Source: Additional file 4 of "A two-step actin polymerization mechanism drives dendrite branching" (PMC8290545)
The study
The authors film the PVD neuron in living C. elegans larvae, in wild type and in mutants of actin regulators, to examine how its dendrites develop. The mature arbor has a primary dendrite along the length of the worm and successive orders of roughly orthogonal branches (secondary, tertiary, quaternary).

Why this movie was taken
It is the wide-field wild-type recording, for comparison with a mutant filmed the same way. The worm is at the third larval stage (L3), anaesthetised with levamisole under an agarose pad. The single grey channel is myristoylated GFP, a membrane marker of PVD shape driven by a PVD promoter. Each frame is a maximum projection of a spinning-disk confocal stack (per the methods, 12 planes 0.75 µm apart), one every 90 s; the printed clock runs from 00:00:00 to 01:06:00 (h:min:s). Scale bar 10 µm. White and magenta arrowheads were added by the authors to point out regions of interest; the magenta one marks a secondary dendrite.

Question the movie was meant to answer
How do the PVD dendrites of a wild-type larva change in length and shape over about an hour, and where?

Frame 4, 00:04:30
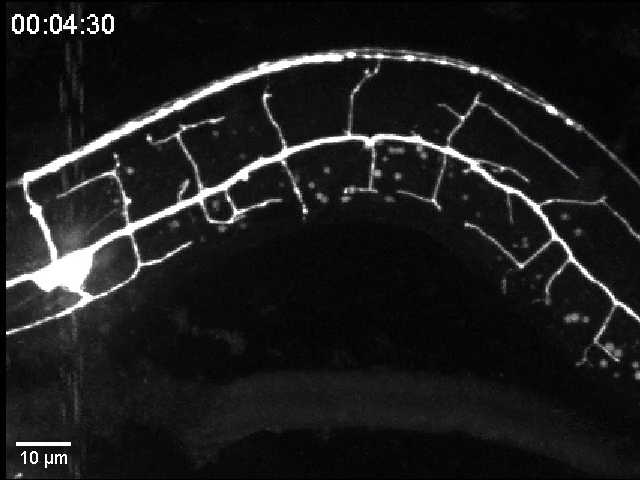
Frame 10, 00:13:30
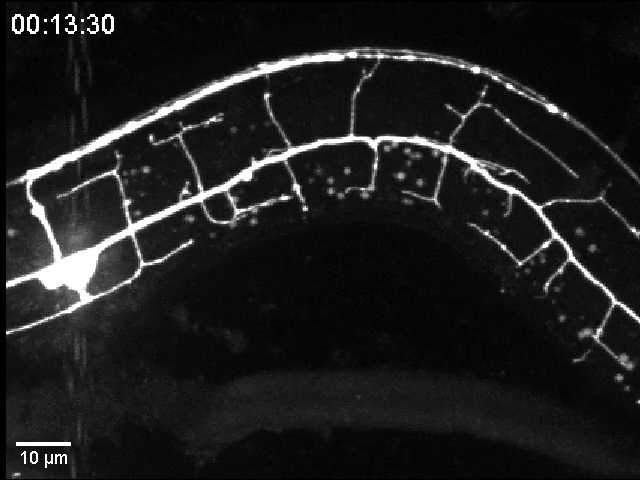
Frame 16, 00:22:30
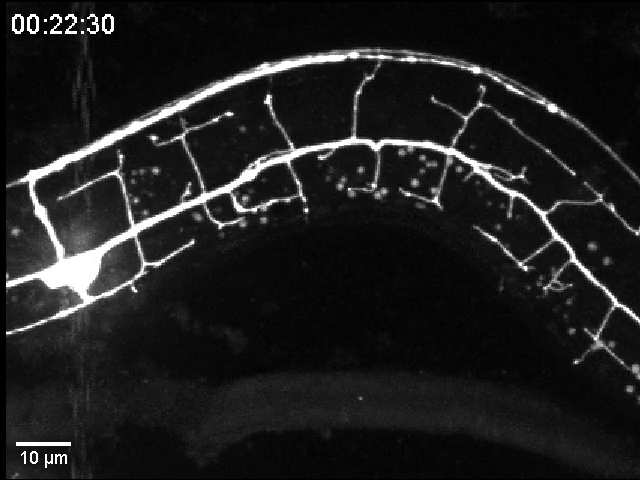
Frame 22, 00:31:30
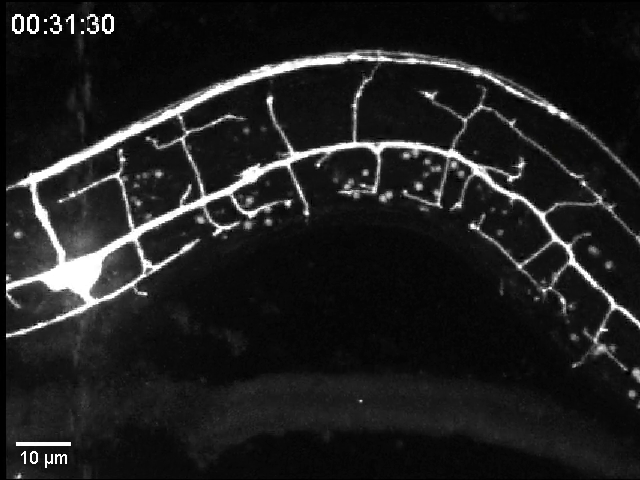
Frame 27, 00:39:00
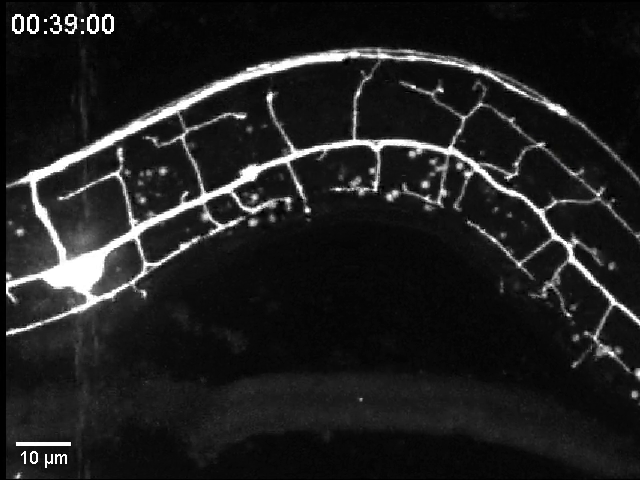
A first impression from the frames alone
A new outward twig emerges at or near the place where two sister branches joined. The gap between the two branches closes between frames 1 and 2 and the arc stays continuous. From about frames 12-16 a twig grows dorsally from close to the former gap. It persists for the rest of the film and becomes forked or curled. A second twig arises nearer the soma by about frame 31. The notes record the lasting link and the twig separately. Together they suggest that a stable sister junction might become a site for quaternary outgrowth instead of triggering retraction. Coincidence with a muscle-border position that favours quaternaries is the main alternative.

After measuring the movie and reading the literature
Twig sprouts where two dendrite tips met
In one worm larva, two branches of a sensory neuron met and stayed joined, and about 15 minutes later a small side branch grew from the closed gap, but this happened at only 1 of 3 traced joins and chance alone could easily explain it.

What is missing comes first. Whether a join promotes branching needs twig counts at joined and matched unjoined sites in many larvae, and a test of membrane continuity. These movies offer neither. Inside this one larva, a twig grew in the closed gap at 1 of 3 traced joins.

PVD tertiaries normally touch their sisters and pull back, leaving a gap (PMC6605669). The reader noticed a pair, the soma's dorsal process and the first dorsal secondary, that joined and stayed joined, with a twig rising later near the join.

That observation holds. Frame 1 has an empty 3.5 µm gap with sharp ends. Frame 2 has a thin bridge, dimmest at position 42 of a 61-pixel arc, which brightens over the next frames and stays continuous to the end, though part of the span remains thin. A stub appears at frame 12, weakens, and grows for good from frames 15-16, with its base at positions 36-42, inside the gap and within about 1 µm of the pinch. Registration error reached 2 pixels in some frames, against a margin of at least 5. A dropout in frame 1 is not excluded, because the closure is faster than the paper's average growth speeds.

The interpretation cannot be decided. The same arc gave outgrowth at three sites, only one of them in the gap. Chance alone puts at least one of two or three twigs in that gap 52-67% of the time, or within 4 pixels of the pinch 24-34%. A second join lasted about 20 min, reopened and gave no twig. A third was followed by a twig about 2 µm from the contact. A possible contact at the right could not be scored. The site was bright before outgrowth, but near saturation and hardly brighter than one flank in frame 8, so I do not claim a swelling. In the other direction, the one clearly lasting join did give a twig close to its pinch. The other movies viewed show no closing gap in the frames sampled.

The passages and figures I read in the source paper do not mention the join or its twig. The nearest known result already ties sister contact to quaternary formation, by retraction and a right-angle turn, and kpc-1 mRNA sits at contact and branching points. What remains new is one case in which the link did not retract. I put ordinary spaced branching at about 80% and an effect of the join at under 10%.

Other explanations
1. A lasting join, or material left by two recently growing tips, favours branching there. About 8%. For: position, 15 min lag, a twig soon after the third join. Against: 1 of 3 joins, 1 of 3 outgrowth sites on the arc, high chance probability. The join without a twig reopened, so lasting joins number only one clear case.
2. Membrane fusion (EFF-1 type) at the junction. Untested: one membrane marker in a maximum projection cannot separate fusion from contact. It is contained in rival 1.
3. The frame 1 gap is a focus or projection dropout, so no join was filmed. About 10%. For: 3.5 µm in 90 s, about 1.2 µm/min per end if shared, exceeds the paper's average growth speeds (up to about 0.7 µm/min, Fig. 2I), and it falls between the first two frames. Against: background unchanged, neighbours in focus, sharp ends, and a bridge that starts dim and fills over three frames.
4. Registration error moving the twig into the gap. Very unlikely, 2% or less: residuals up to 2 px against a margin of at least 5 px.

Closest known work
Nearest: PMC6605669 (opened at passages). 3° PVD branches touch, retract and leave a gap; tips then typically turn at a right angle to make a 4° dendrite. Same: a quaternary arising at or near a sister-contact site. Differs: there it follows retraction, here the link persists. Failure to retract is also known, more often in unc-6 mutants, and overlaps are rare (<5%) in mature neurons. What is left as new: one wild-type case of a quaternary from a link that did not retract.
PMC11333003 (opened at passages): kpc-1 mRNA at branching points and retracted contact points, with a model of local DMA-1 loss at both. No time course of a twig from a lasting join.
PMC8290545 (source): swellings precede quaternary filopodia; no relation to joins.
PMC13246438 (opened at passages): stochastic growth with ligand-dependent stabilisation, consistent with the ordinary explanation.
PMC4169376 (opened, but only reference-list text came back): abstract concerns self-avoidance; it cites Oren-Suissa 2010 (EFF-1), which I did not read.
PMC8989329 (abstract only): reconnection after dendrite cutting.

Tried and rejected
Stated refutation (base outside the gap): not met, the base is inside. Twig position as proof of a privileged site: rejected, 52-67% chance for the gap and 24-34% within 4 px of the pinch. Pre-twig swelling: not established (near saturation, width not measured, one flank as bright in frame 8). Other contacts in the movie: the second and third secondaries were already joined in frame 1 and separated by about frames 12-16; an outgrowth at frame 12 sat at the second secondary's corner and later became the tertiary that met its neighbour, not a twig at the contact. A possible contact between two secondaries at the right, about frames 20-24, then parted; several twigs lie near it, so I could not score it and the right of the field is not a clean join-free control. gex-3 movie as a negative control: a loop by the soma is connected from frame 1, but the mutant makes few quaternaries, so it tests nothing.

